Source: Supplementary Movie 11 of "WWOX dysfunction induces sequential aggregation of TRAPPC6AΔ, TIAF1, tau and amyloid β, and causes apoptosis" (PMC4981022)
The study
The authors use cultured cells, mouse tissue and human brain samples to study where TRAPPC6AΔ (TPC6AΔ), a shortened isoform of a vesicle-trafficking protein, is located in cells, what it binds and how it behaves under different stimuli.

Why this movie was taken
It appears to belong to the test of a mitochondrial insult. COS7 monkey kidney fibroblasts transiently expressing ECFP-tagged TPC6AΔ (blue) were stained with MitoTracker Red (red, mitochondria; the authors use it to follow mitochondrial membrane state) and treated with CCCP, a chemical that acts on mitochondria. Only some cells express the blue protein. Single panel, time-lapse fluorescence microscopy, both colours overlaid. The printed clock, apparently minutes:seconds, runs from 00:29 to 660:29 (about 11 h; 66 frames, roughly 10 min apart). Scale bar 20 µm. The CCCP dose and exact time of addition are not stated. The paper's text and figure legend number the movies differently; the legend and the colours fit this one.

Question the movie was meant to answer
After CCCP treatment, what happens over time to the mitochondrial stain, to the distribution of TPC6AΔ and to the cells?

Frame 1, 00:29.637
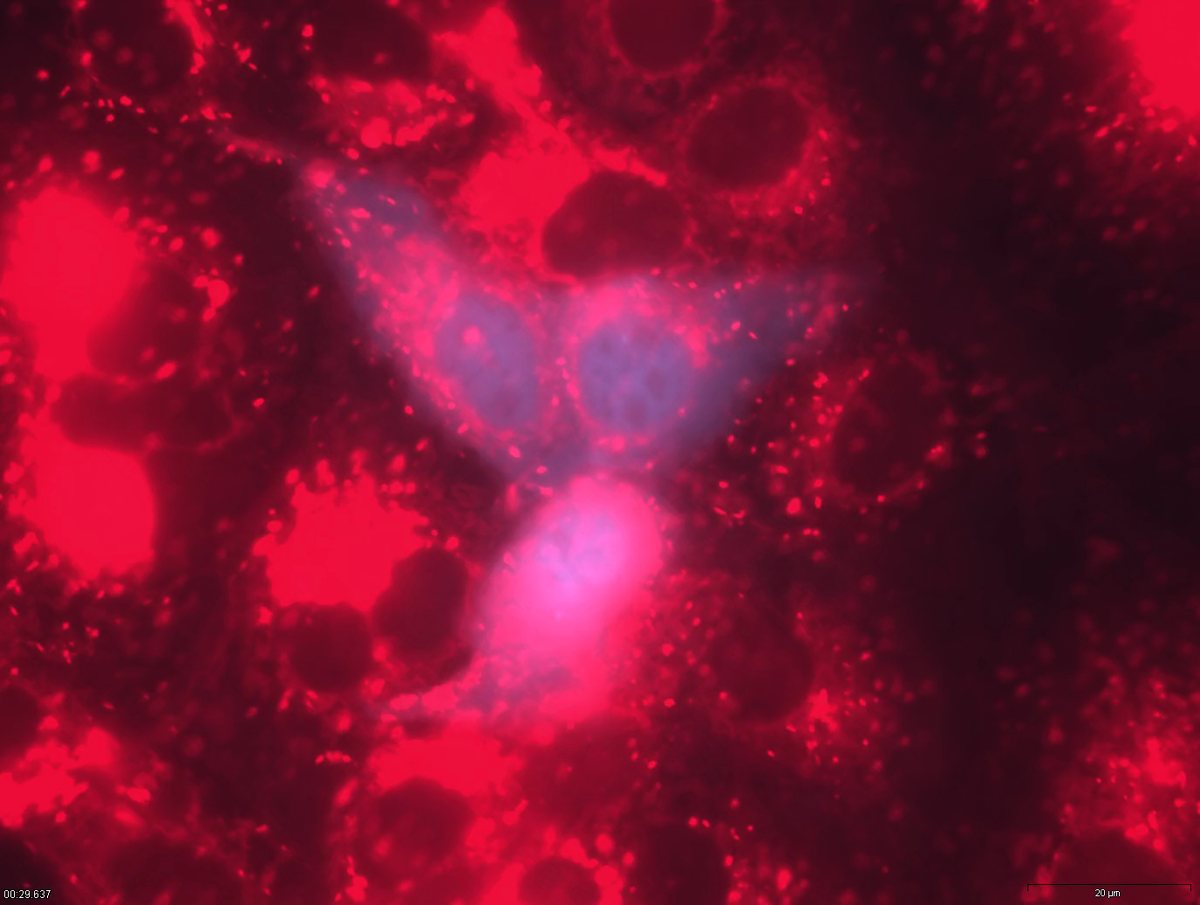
COS7 fibroblasts keep their mitochondria polarised by pumping protons across the inner membrane. That voltage drives ATP synthesis and draws in MitoTracker, a cationic dye. CCCP carries protons back across the membrane and collapses the voltage, so the experiment asks how mitochondria, TPC6AΔ and cell survival respond. MitoTracker Red can also bind mitochondrial proteins, so its signal may outlast the voltage.

The mitochondria already look fragmented: in the thinner cell regions they are separate dots and short rods rather than the long tubules typical of healthy COS7 cells. In other cells CCCP causes this by triggering OMA1 to cleave the fusion protein OPA1 while Drp1 continues fission (PMC5346411). With no pre-treatment frame, crowding or transfection stress could also explain it. Many untransfected cells hold dense dye-filled masses beside their dark nuclei, probably clustered mitochondria or thick cell bodies, but saturation hides their structure and potential.

ECFP-TPC6AΔ fills the cytoplasm of two adjoining, spread cell bodies but is richer in their nuclei, by about 1.2–1.3 times, with darker patches that are probably nucleoli. Below them, a compact expressing cell is brighter in both signals, perhaps because it is thicker or partly rounded, and its nuclear signal is about 1.7 times the cytoplasmic one. The protein shows no obvious concentration on mitochondria. All three nuclei remain discernible, and no cell is visibly disintegrating yet.

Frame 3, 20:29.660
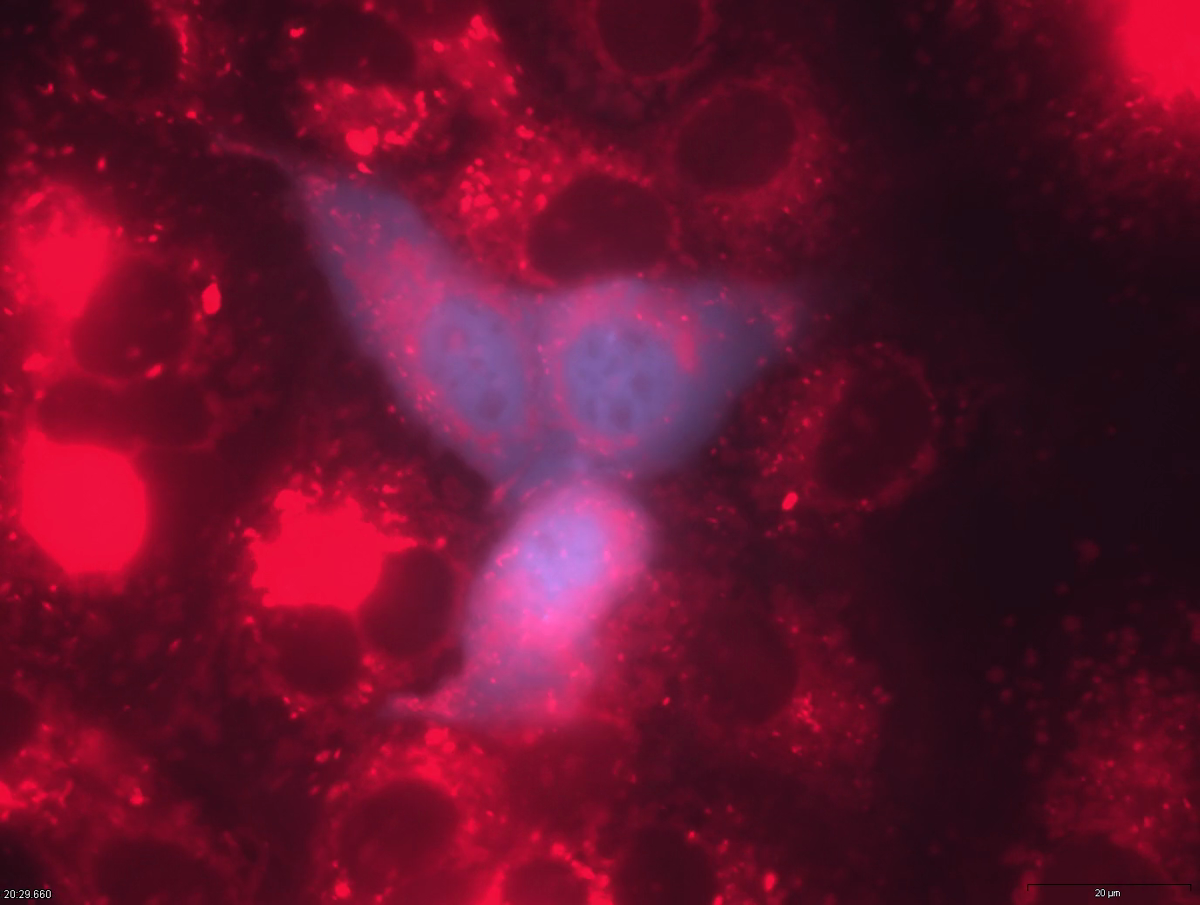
Mitochondria across the field are losing MitoTracker, as expected if CCCP is dissipating the proton gradient that holds the cationic dye. In the two spread expressing cells, bright rods and dots dim steadily into a fainter perinuclear haze. The compact cell loses much of its signal within the first ten minutes. Untransfected neighbours fade too, with about a third of their bright dots gone by 20 minutes, so the loss does not require TPC6AΔ. Bleaching or defocus could contribute, and several cells remain saturated, hiding any loss there.

One dense mass beside an untransfected nucleus now resolves into separate round granules, supporting clustered organelles, probably fragmented or swollen mitochondria.

ECFP-TPC6AΔ remains in cytoplasm and nucleus, still richer in all three nuclei, with no clear move onto mitochondria. The compact cell's nucleus becomes easier to see because the overlying MitoTracker has dropped; its nuclear share has not risen, so nothing suggests import. The right-hand expressing cell has drawn in its outer tip slightly, perhaps early loss of adhesion, but all three cells remain intact: mitochondrial dye loss precedes any visible death.

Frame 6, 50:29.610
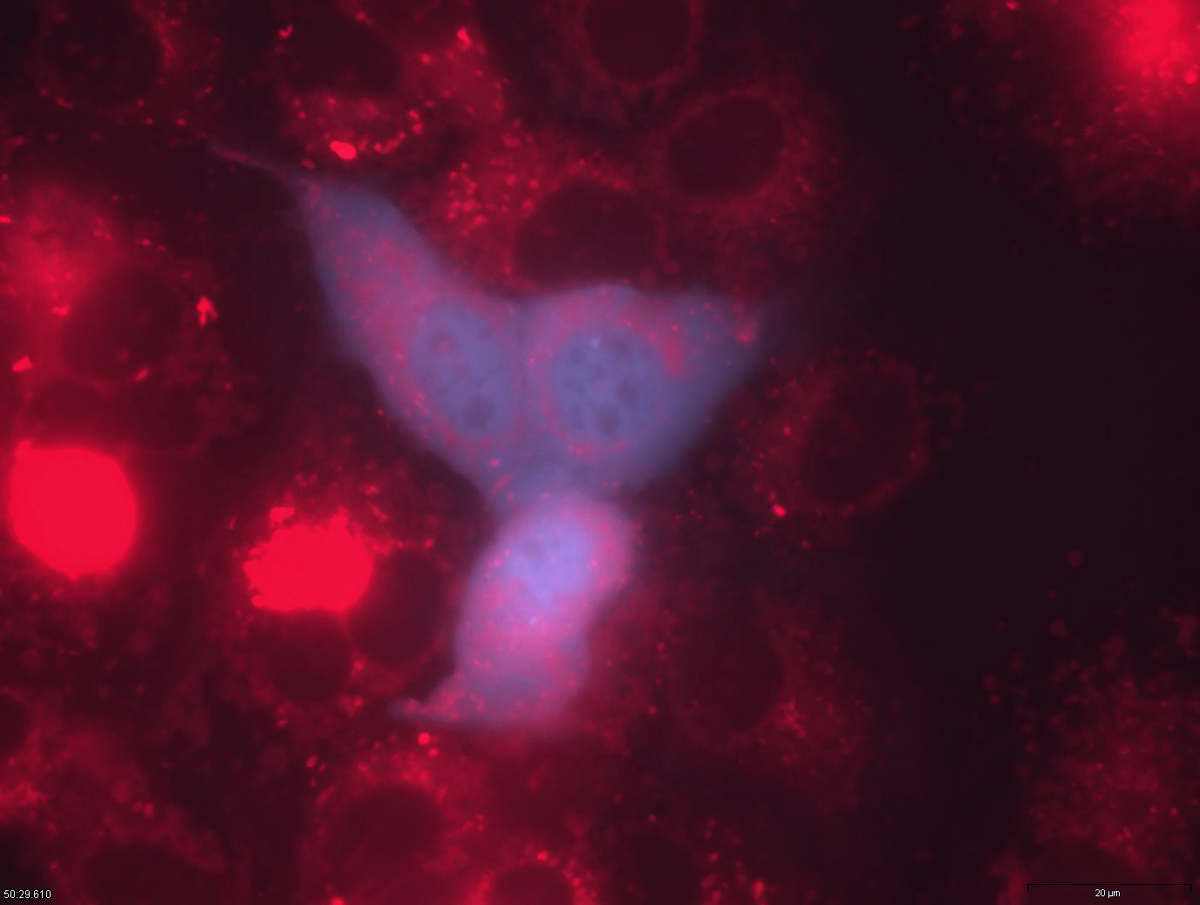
Mitochondria continue to lose MitoTracker, consistent with sustained uncoupling. In the left-hand untransfected cell, a saturated perinuclear mass fades within 20 minutes to a dim haze with scattered dots, while the compact expressing cell dims more gradually. The surrounding haze falls too, so dye released from mitochondria is probably leaving the cells or bleaching rather than building up in the cytosol. The rounded untransfected cell and the jagged mass near it stay saturated, so loss there cannot be judged; heavy dye binding in a thick or dying cell is possible.

ECFP-TPC6AΔ starts to even out between nucleus and cytoplasm: the nuclear level holds while the cytoplasmic level rises a little, so the nuclear excess slips from about 1.7 to 1.55 times in the compact cell and from about 1.2 to 1.15 in the pair. Cytoplasm thickening as the cells draw in could do this, as could protein leaving the nucleus. A MitoTracker-positive crescent beside the right-hand nucleus gains no matching ECFP.

The right-hand expressing cell retracts its tip a few micrometres further, leaving a faint wisp. This strengthens the case for weakening adhesion or contraction, though all three expressing cells remain intact.

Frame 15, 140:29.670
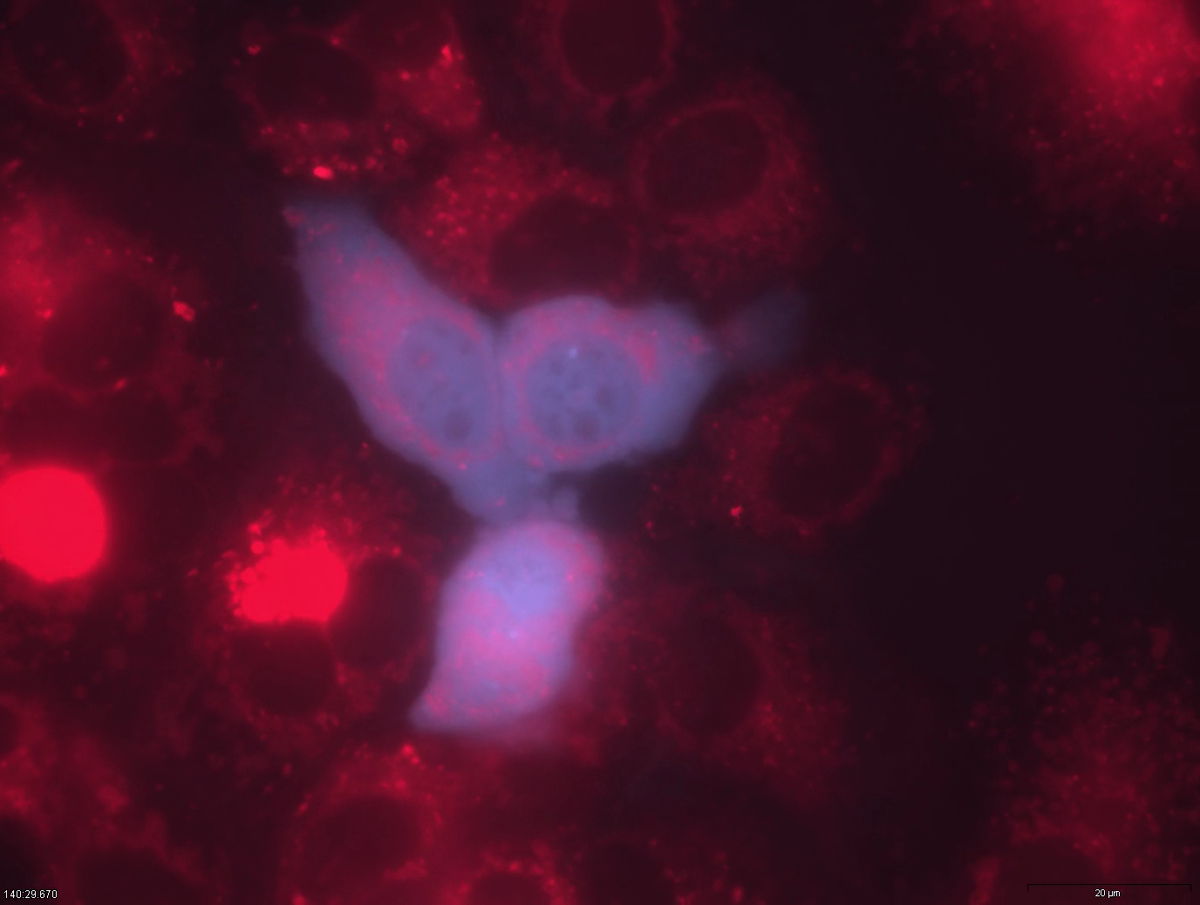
The expressing cells are now pulling in their edges and losing contact, probably because adhesion is failing while actomyosin still contracts, which ATP shortage from uncoupling could promote. The left-hand cell withdraws its long tail to a stub by about 80–100 minutes, and the compact cell draws in its foot. A gap then opens between the compact cell and the pair above, with small knobs at the border that may be early blebs or remnants of withdrawing processes. Beyond the right-hand cell's tip, the faint wisp has become a larger, out-of-focus lobe, perhaps a bleb or lifting cytoplasm.

MitoTracker loss has slowed. Bright dots in untransfected cells halve again, while the haze in the expressing cells levels off or falls slightly even as these cells thicken. That fits dye leaving the cells or bleaching, and gives no sign of released dye building up inside them.

ECFP-TPC6AΔ keeps evening out: its cytoplasmic level rises while the nuclear level stays nearly constant, leaving a nuclear excess of only about 1.1 times in the pair by 140 minutes, and less in the compact cell too. The mottled ECFP in the compact cell is weakest where MitoTracker is brightest, so the protein lies between mitochondria rather than on them. All three nuclei stay intact. Untransfected cell margins are too faint to tell whether this retraction is specific to expressing cells.

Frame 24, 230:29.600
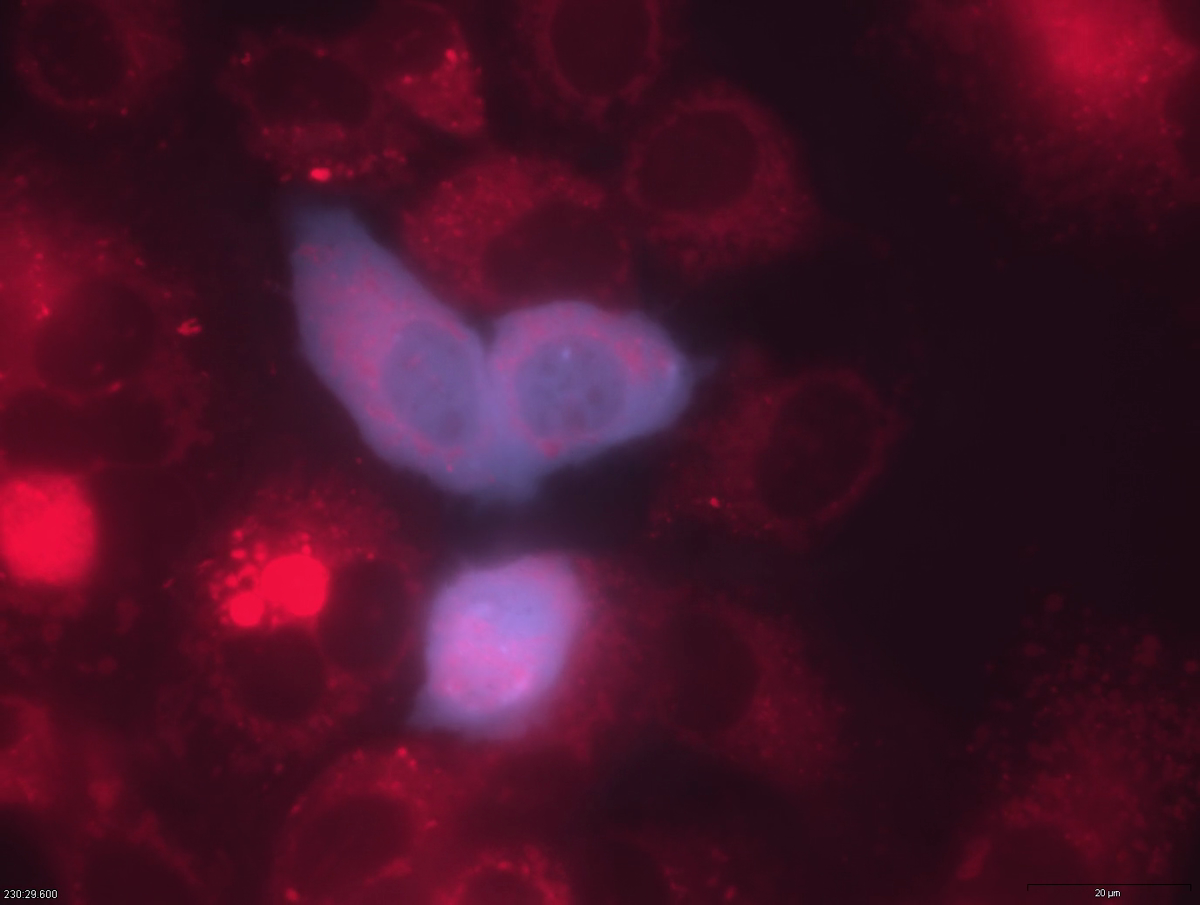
The expressing cells complete their separation and keep contracting. A knob between the compact cell and the pair is drawn into a thin strand by about 170 minutes, then is gone by 200, as expected if a last adhesive tether or retraction fibre thins and lets go. The right-hand cell's outer lobe shrinks back to a small spike by 220–230 minutes. Both structures therefore look more like remnants of withdrawing processes than blebs. The compact cell shortens and rounds, probably as contraction outlasts adhesion, and its MitoTracker signal gathers on the side away from the gap.

In untransfected cells the dye is now mostly a perinuclear haze with few distinct dots. The jagged saturated mass shrinks into smooth, round bodies, possibly swollen organelles or dye-filled vacuoles, while the rounded cell finally dims a little.

ECFP-TPC6AΔ has now almost lost its nuclear excess, at about 1.0 times the cytoplasmic level in the pair and 1.1 in the compact cell. Rounding, which stacks more cytoplasm above and below each nucleus, may explain much of this; relaxed nuclear retention as energy runs down is a guess that an ECFP-only cell would test. The protein still does not join mitochondria. All three nuclei remain intact, so retraction still precedes any visible death.

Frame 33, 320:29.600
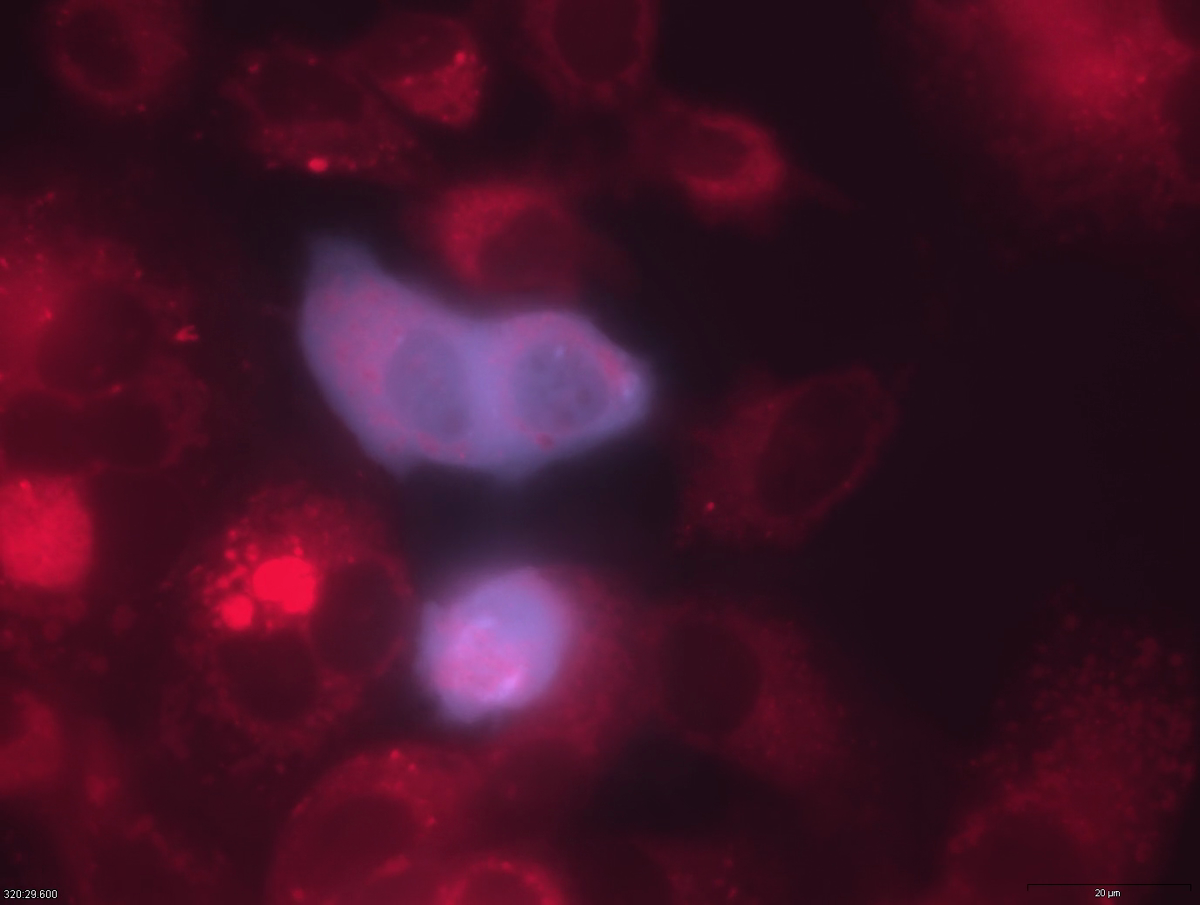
Untransfected cells are now contracting too, so retraction does not require TPC6AΔ and is more likely a general response to lost mitochondrial function, though hours of imaging stress could add to it. The cell directly above the expressing pair shrinks steadily away from it. The cell further right changes later: from about 280 minutes it narrows, pulls its cytoplasm around the nucleus and leaves a thin tail, and by 310–320 it puts out faint, dye-poor lobes along its lower margin, probably the first blebs in the field. As both compact, their MitoTracker becomes a brighter, smoother perinuclear haze. This probably reflects thicker, crowded cytoplasm rather than recovered membrane potential.

The expressing pair keeps contracting. The right-hand cell's tip draws in toward its nucleus, and the notch between the two cells fills as they press together, with stronger ECFP there probably reflecting greater depth. The compact cell is nearly round. TPC6AΔ is now about equal in nucleus and cytoplasm. Small bright patches persist at the compact cell's lower margin and near the right-hand tip, either membrane folds or local accumulation, and they do not match the brightest MitoTracker. Nuclei remain discernible without clear fragmentation, so these cells are contracting but not visibly breaking up.

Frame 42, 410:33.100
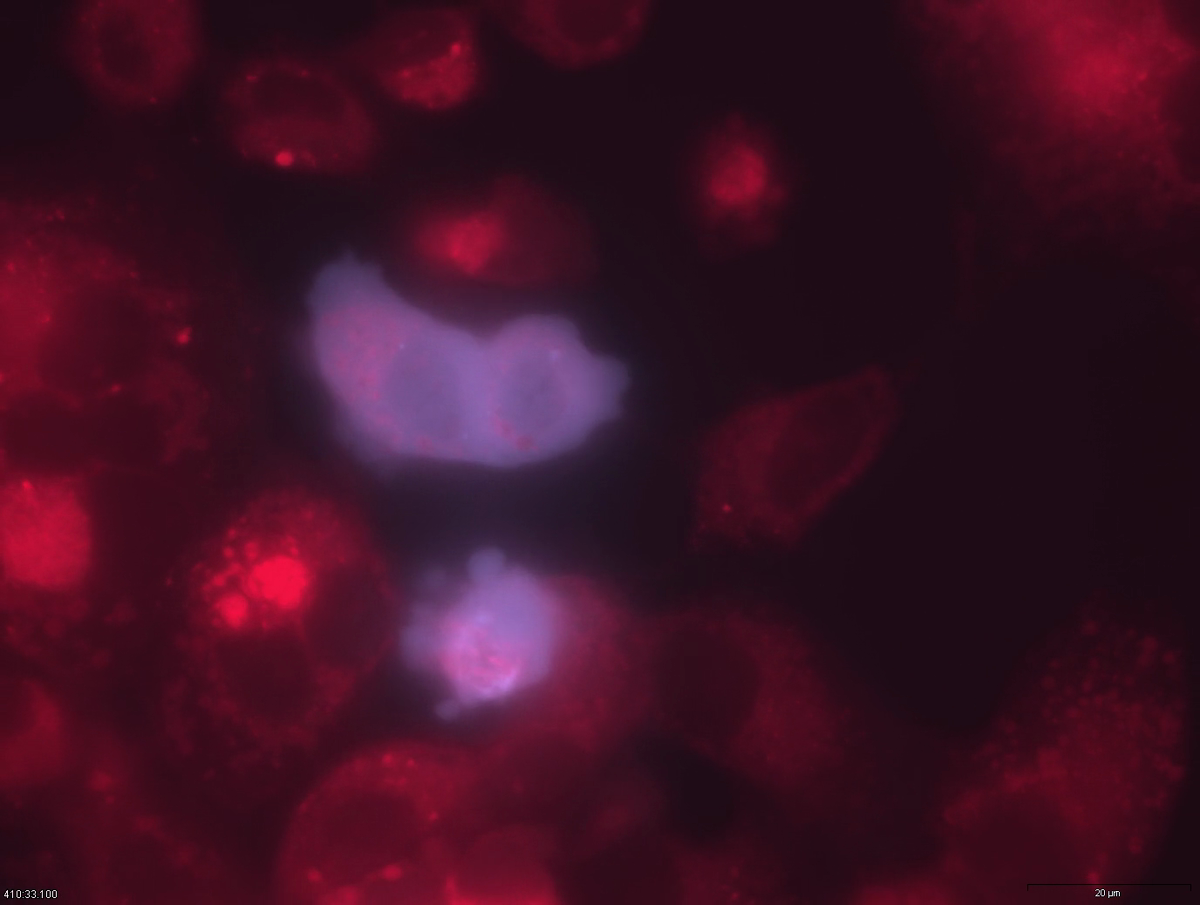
Blebbing now spreads through both expressing and untransfected cells, a visible sign that injury is becoming severe. The untransfected cell to the right rounds up and sprouts distinct lobes by 330–350 minutes that change shape from frame to frame, and drops a piece of its tail. Another untransfected cell below the compact cell pushes out a row of small knobs at about 370–380. The compact expressing cell roughens at its left margin by about 350, and by 400 knobs protrude from several sides. Blebbing therefore does not need TPC6AΔ, and an untransfected cell led. Actomyosin pressure probably forces cytosol out where membrane has detached from the cortex. Caspase-activated ROCK1 commonly drives this in apoptosis, but injured cells can bleb without it.

ECFP-TPC6AΔ fills the compact cell's blebs while MitoTracker stays mostly in the cell body, and the untransfected blebs are dye-poor too, suggesting that soluble protein flows out more readily than mitochondria. Retained ECFP argues against gross membrane rupture.

The untransfected cell above the pair gathers its dye-filled cytoplasm into a dense cap beside its nucleus. The right-hand expressing cell's bright tip spot disappears and its tip becomes notched by 410, perhaps as blebbing begins. Both nuclei in the pair remain whole, but fainter against the cytoplasm, probably through thickening or focus change.

